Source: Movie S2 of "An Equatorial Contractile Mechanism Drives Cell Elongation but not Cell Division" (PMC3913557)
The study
The authors film notochord cells in living embryos of the sea squirt Ciona intestinalis. The notochord is a rod of 40 cells in single file in the tail. They study the actin and myosin cytoskeleton of these cells and how the cells change shape after their last division.

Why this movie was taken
To watch two surfaces of notochord cells at once: the basal membrane, around the circumference of the cylindrical cell facing the notochordal sheath, and the apical (luminal) membrane, at the cell ends where pockets of extracellular lumen emerge between neighbouring cells. The stage is early lumen formation. It is a Nomarski (DIC) recording of a single optical section, in greyscale, with no fluorescent marker; no mutant or drug treatment is mentioned. Frames are 3.5 s apart, 85 frames, so about 5 min; playback is 6 frames/s. One panel, with no printed clock, labels or scale bar. Exact age and embryo orientation are not stated for this movie.

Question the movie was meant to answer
How do the basal and luminal membranes of a notochord cell behave over time, and are their movements related?

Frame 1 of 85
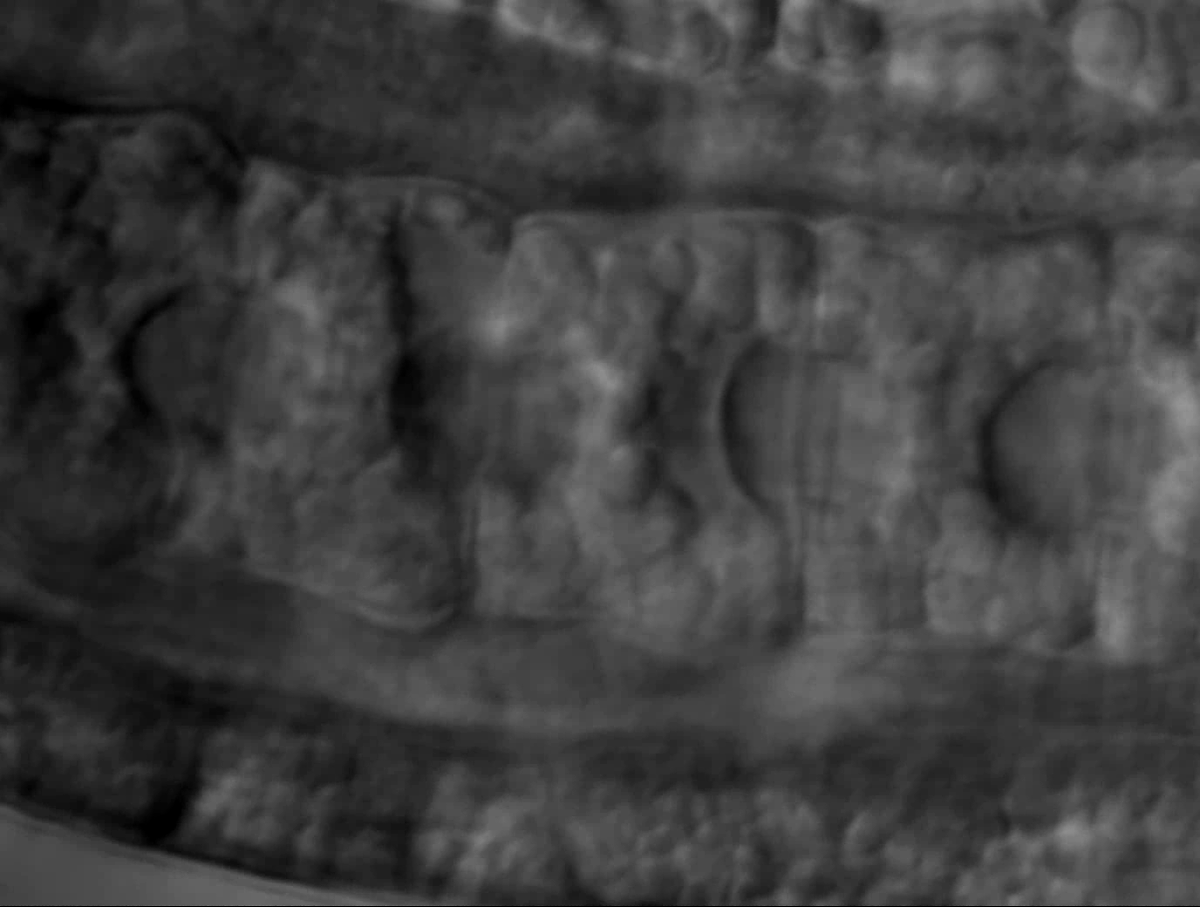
The notochord here is at the stage when it stops being a stack of cells and starts becoming a hollow tube. Each drum-shaped cell has a lateral basal surface pressed against the sheath and two end faces shared with its neighbours. In work on other Ciona embryos, an actomyosin ring around the basal equator helps these cells elongate, and the end faces then acquire apical identity, secrete fluid between them and open separate lumens that later join. Water and ion transport probably inflate each pocket, while cortical tension on both surfaces resists or redirects the pressure. Because the cytoplasm is nearly incompressible, a push at one surface could displace the other; filming both tests whether they move together.

At this moment several cells in the row already border smooth, rounded pockets centred on their junctions, while the cell-cell contacts still run to the sheath around them. The lumens are therefore separate and confined to the middle of the end faces. Their curved walls bulge into the cells, consistent with pressurised fluid. The cytoplasm is granular, probably with yolk, and the cell periphery looks lobed in places, so the cortex may not be uniformly taut. A single frame cannot tell whether either membrane is moving.

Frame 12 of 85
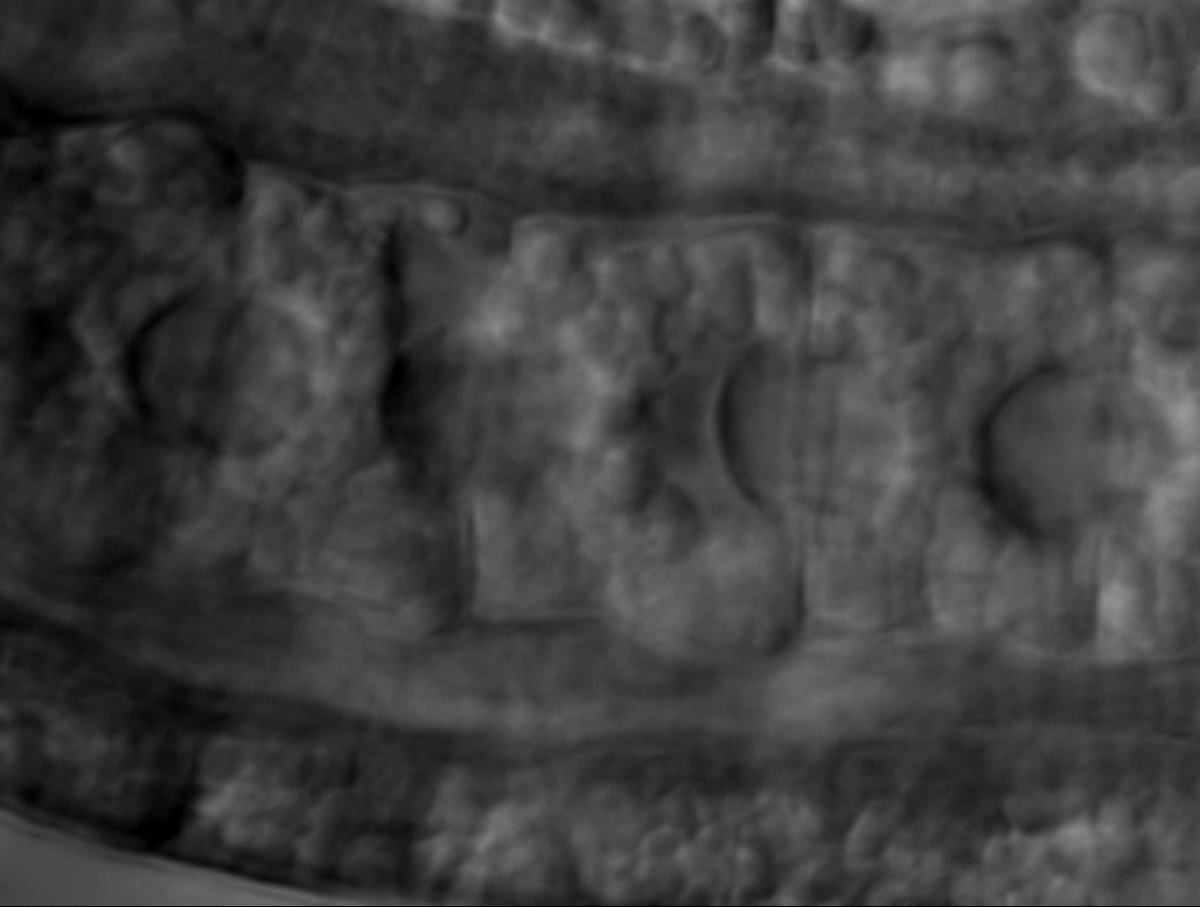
The basal surface is already active: over about 38 s, different corners of the same notochord cell move in opposite directions. In the middle cell of the row, the lobed corner beside the junction holding a lumen loses its creases and fills into one smooth, rounded bulge within about 20 s, then holds. Straight across the cell's width, at the other basal corner of the same end, the membrane draws slowly inward, away from the sheath. Meanwhile, the similar rounded corner of a nearby cell loses its sharp convex outline, so the cells are not bulging in step. Filling at one corner with withdrawal at another resembles blebbing: probably the actomyosin cortex weakens or detaches locally, and pressure from contraction elsewhere drives cytoplasm into the gap. Membrane growth alone would not readily explain such a fast, local change.

The lumen beside the bulging cell barely changes its curvature or its distance from the junction. The pocket nearest the darker end of the row shows a clearer far edge, but a slight focus shift could explain that. Basal movement therefore does not yet have an obvious luminal counterpart.

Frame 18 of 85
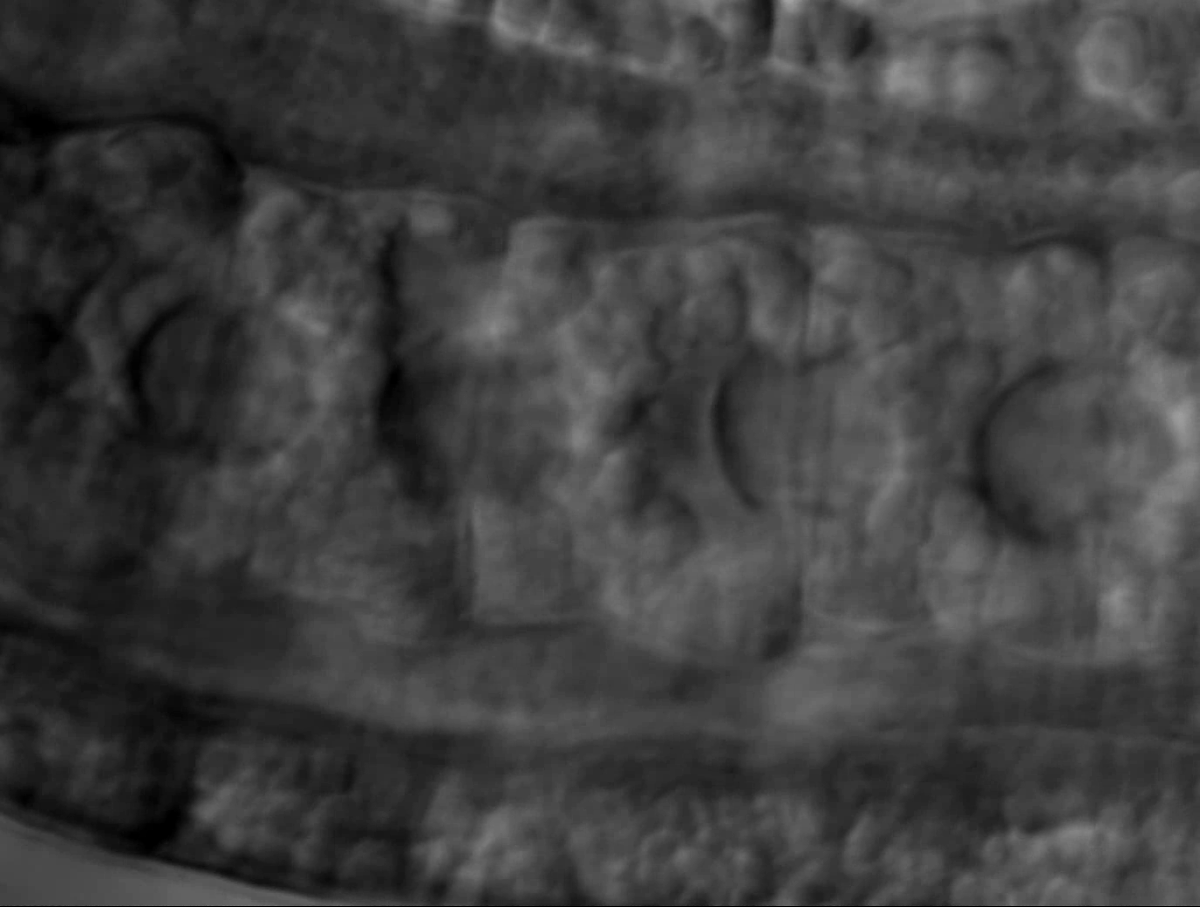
The middle cell's two basal corners are now in different phases. Its first bulge has stopped growing and holds over these 21 s: its margin beside the junction softens, but it does not move inward, so this is a pause and the softening may be focus. At the corner straight across the cell, the membrane keeps drawing away from the sheath, at a steady, slow pace since the start, while the cytoplasm beneath regroups into rounder folds. Slow inward movement of this kind fits the retraction phase known from other blebbing cells, in which actin and then myosin reassemble under the bare membrane and pull it back, though DIC cannot show them. The cell's basal cortex therefore acts corner by corner.

The luminal membranes are much steadier. The lumen beside this cell keeps its curvature and its position relative to the junction, and the large pocket farther along keeps its smooth near wall, without clear expansion. Over seconds, then, the basal surface changes while the lumens hold their shape, perhaps because fluid pressure and apical tension are nearly balanced.

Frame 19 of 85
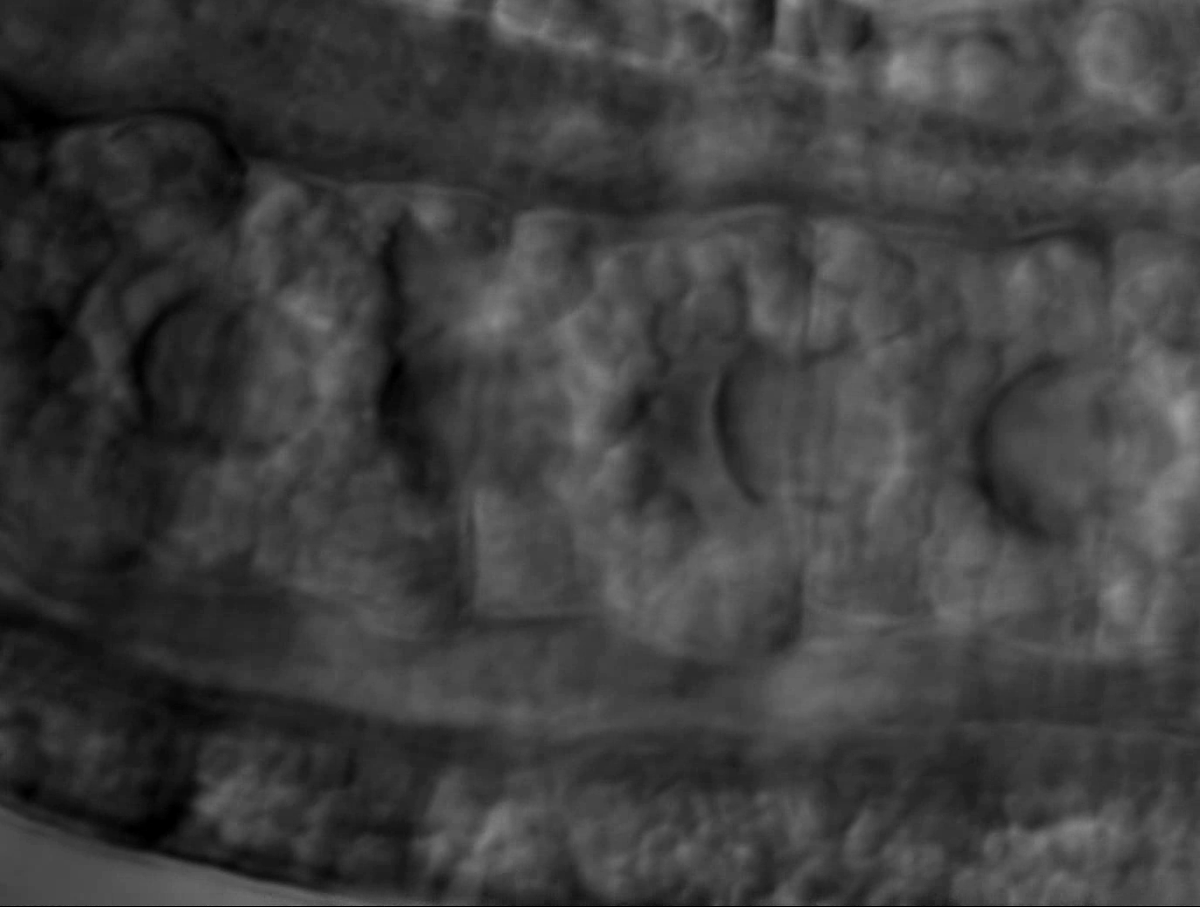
The middle cell keeps its basal bulge over this 3.5 s step, with no resolvable retraction. The bulge still projects beyond the neighbouring cell's basal edge at their shared junction. Its margin near that junction looks a little softer, but the whole field, muscle and epidermis included, jumps slightly at the same time, so a small focus change could account for this. The rounded lobes on the opposite basal side also keep their arrangement and move with the sheath, so this step shows no clear new cortical deformation there.

The lumen between these cells shifts along with the basal surfaces and keeps its curvature. Because every tissue shifts together, this is movement of the embryo or the stage, not evidence that the two membranes are mechanically coupled. If the bulge is a bleb, it is probably in a pause, with the cortex rebuilding beneath its membrane. DIC cannot show actin or myosin directly, so that remains a guess.

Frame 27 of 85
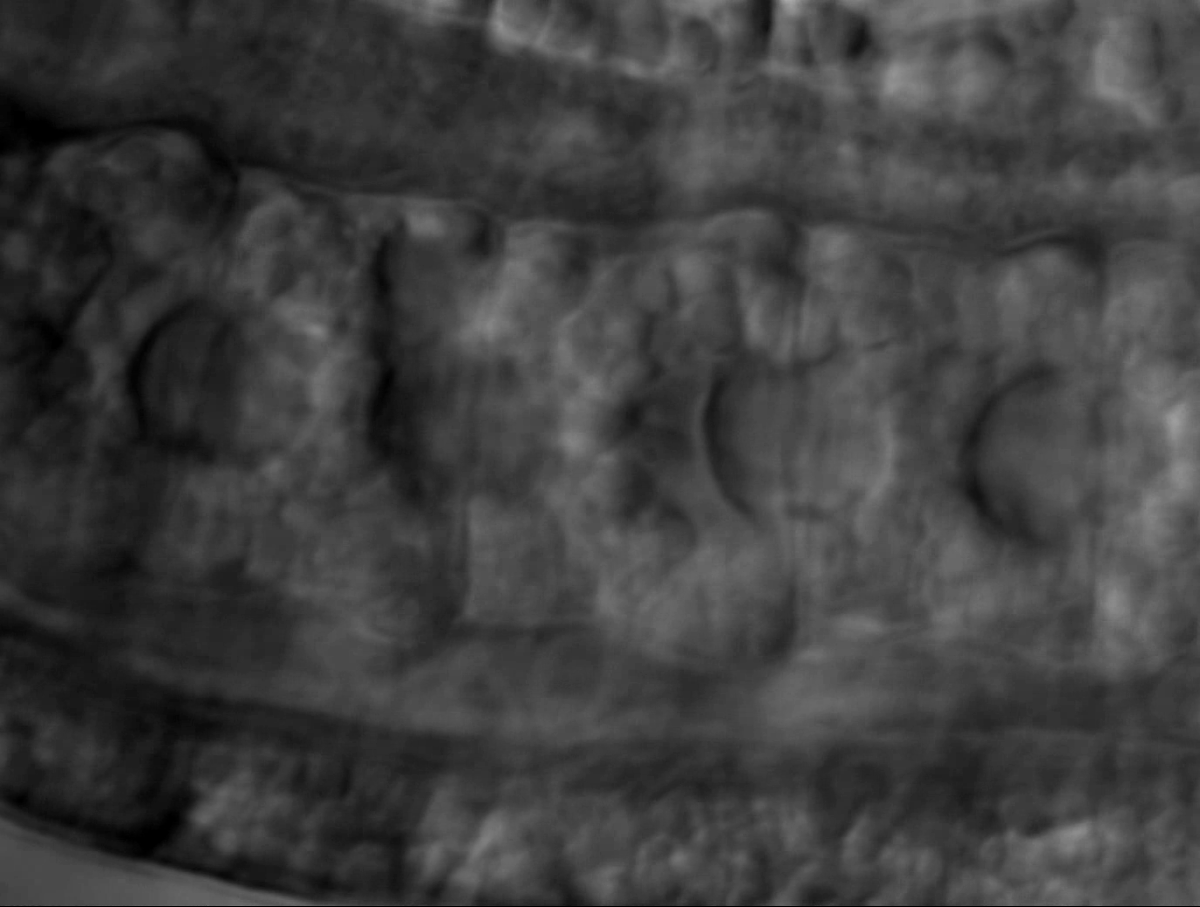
The middle notochord cell now pushes out a second basal bulge, at the corner straight across its width from the first and beside the same lumen-bearing junction. This corner had been drawing slowly inward; within about 10 s it springs out to the sheath and fills with cytoplasm, then rounds into a distinct dome that still stands at the end of the 28 s. A slow withdrawal followed by a fast outward jump is the rhythm of blebbing, with cytoplasm probably pressed into a locally weakened cortex. The row drifts slightly, but drift alone would not dome one stretch of membrane and leave its neighbours flat.

The first bulge persists, so the new bulge did not simply take over its volume.

The luminal membrane of this cell starts to move in the same interval. Relative to the junction it sinks into the middle cell by about 3% of the lumen's width, and the lumen's opposite wall follows, so the pocket begins to slide across its junction rather than swell. The shift is smooth and slight, with no luminal bleb, but it begins as the basal surface lifts.

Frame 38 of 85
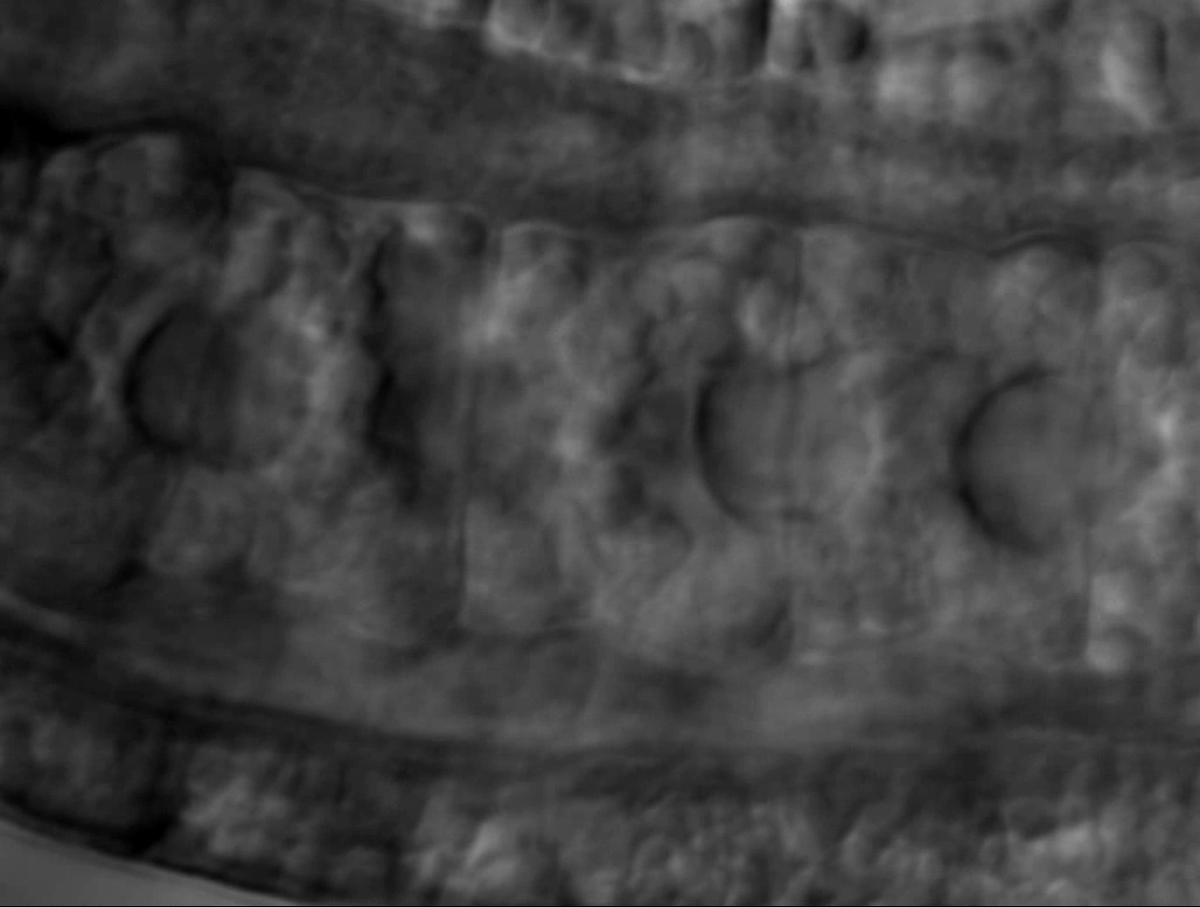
The notochord cells keep remodelling their basal surfaces, and different cells are now in different phases. The middle cell's second bulge has not withdrawn: over about 38 s its narrow dome broadens and flattens along the sheath toward the lumen-side junction, while the folded cytoplasm beneath regroups into rounder lobes. Pressure probably spreads the weakened stretch sideways before new cortex stiffens it. Its first bulge persists, though its margin is less crisp.

In the last 20 s or so, a neighbour farther along the row rounds up a small lobe at its basal corner, beside the junction holding the next lumen. Near the darker end, meanwhile, a large smooth basal dome breaks into smaller lobes, perhaps as cortex re-forms and contracts. This asynchrony points to local, cell-by-cell control.

The luminal membranes slide smoothly and slowly. While its basal bulges stand out, the middle cell's luminal wall sinks a little deeper into the cell, and the lumen's far wall follows it, keeping the width almost constant. The next large lumen's near wall also creeps away from its own junction, into the cell between the two lumens. That cell keeps its thickness because both of its luminal walls move the same way.

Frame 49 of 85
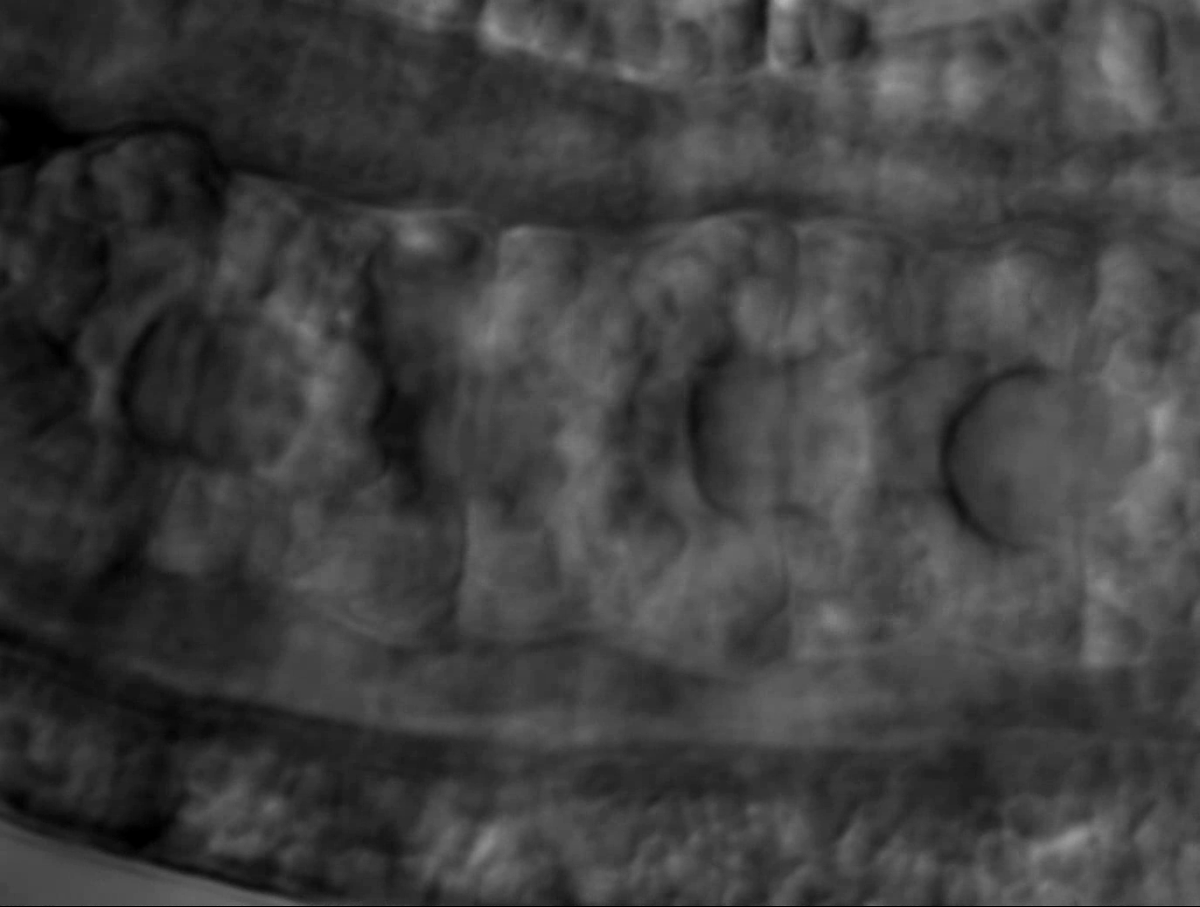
The basal membranes now show both halves of a cycle: some protrusions withdraw while others form. The small corner lobe that had just rounded up beside the junction of the next large lumen loses its separating crease after about 30 s and merges into a flatter cell edge, which fits actomyosin re-forming under a bleb and pulling it in, though DIC cannot show this. On the opposite basal side, the cell on the other side of that junction lifts its arched margin toward the sheath, and a clear, granule-poor rim opens beneath it, probably a new bleb; a small focus step sharpens this view. Meanwhile, the neighbour toward the darker end rounds out a broad bulge beside its junction with the middle cell. The middle cell's second bulge persists, whereas its first becomes creased.

The luminal membranes stay smooth and do not bleb, but they keep sliding. The middle cell's luminal wall sinks further into the cell, so that since the second basal bulge rose it has moved by nearly a tenth of the lumen's width. The lumen's opposite wall moves at least as far, so this is a shift rather than inflation. Basal and luminal membranes of the middle cell are therefore changing together, one outward and the other inward.

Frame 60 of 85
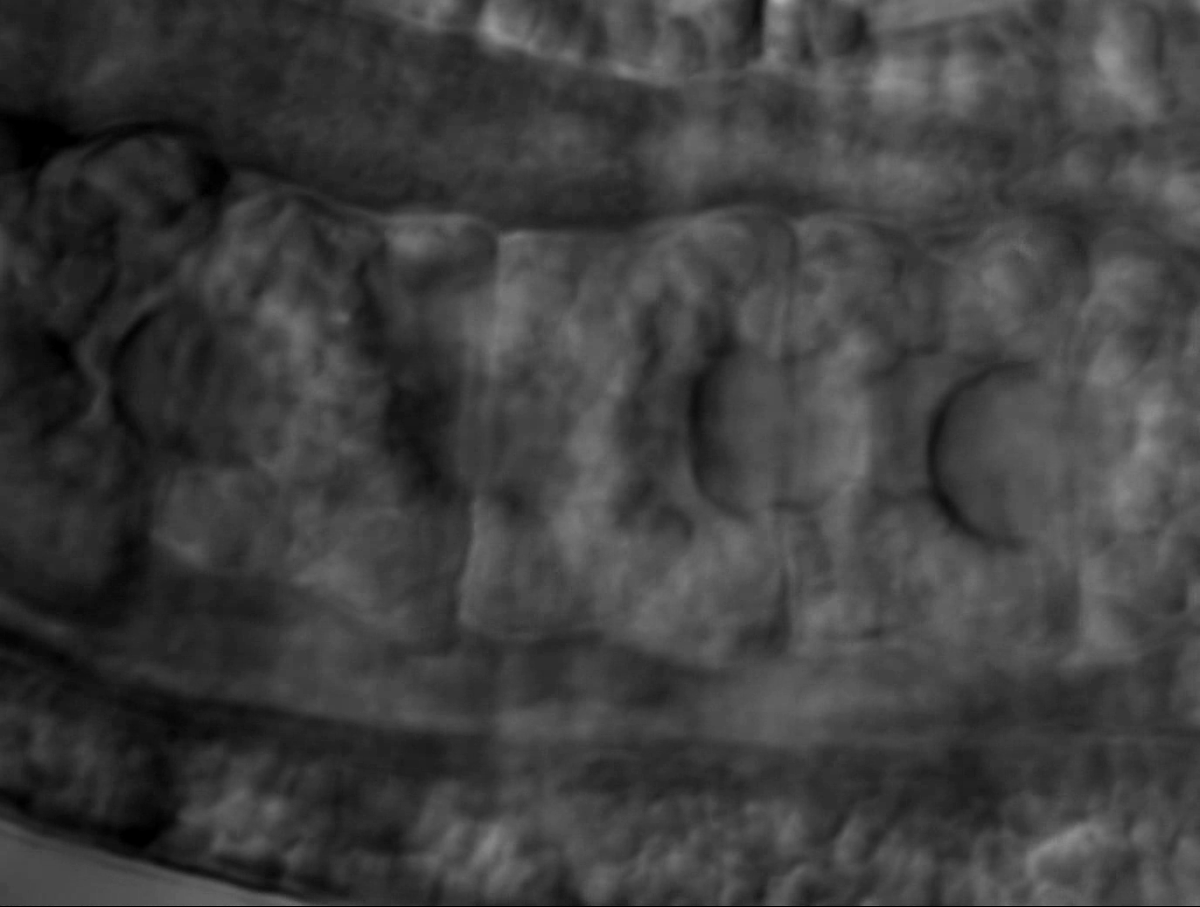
The cell between the two large lumens now takes over the strongest basal activity. At its far corner, the margin keeps rising toward the sheath over a clear, granule-poor rim, and granular cytoplasm starts to fill that space in the last few frames. Clear space first and granules later is what a bleb would show, as membrane lifts off the cortex before organelles follow. The neighbour toward the darker end loses the broad basal bulge it had just formed, and the middle cell's adjoining corner changes outline, but a small focus step at the end makes any push between these two cells uncertain. At its lumen-side end, the middle cell's first bulge loses its crease, while its second bulge stands at its fullest.

The middle cell's luminal wall reaches its deepest position in the same interval and stops. The large lumen's near wall keeps creeping toward the next lumen, and its far wall moves even farther the same way, while their junction hardly moves, so the pocket is sliding across its junction rather than inflating. Because the near wall advances while the facing wall no longer gives way, the cell between the two lumens starts to thin at its centre. Neither luminal membrane blebs.

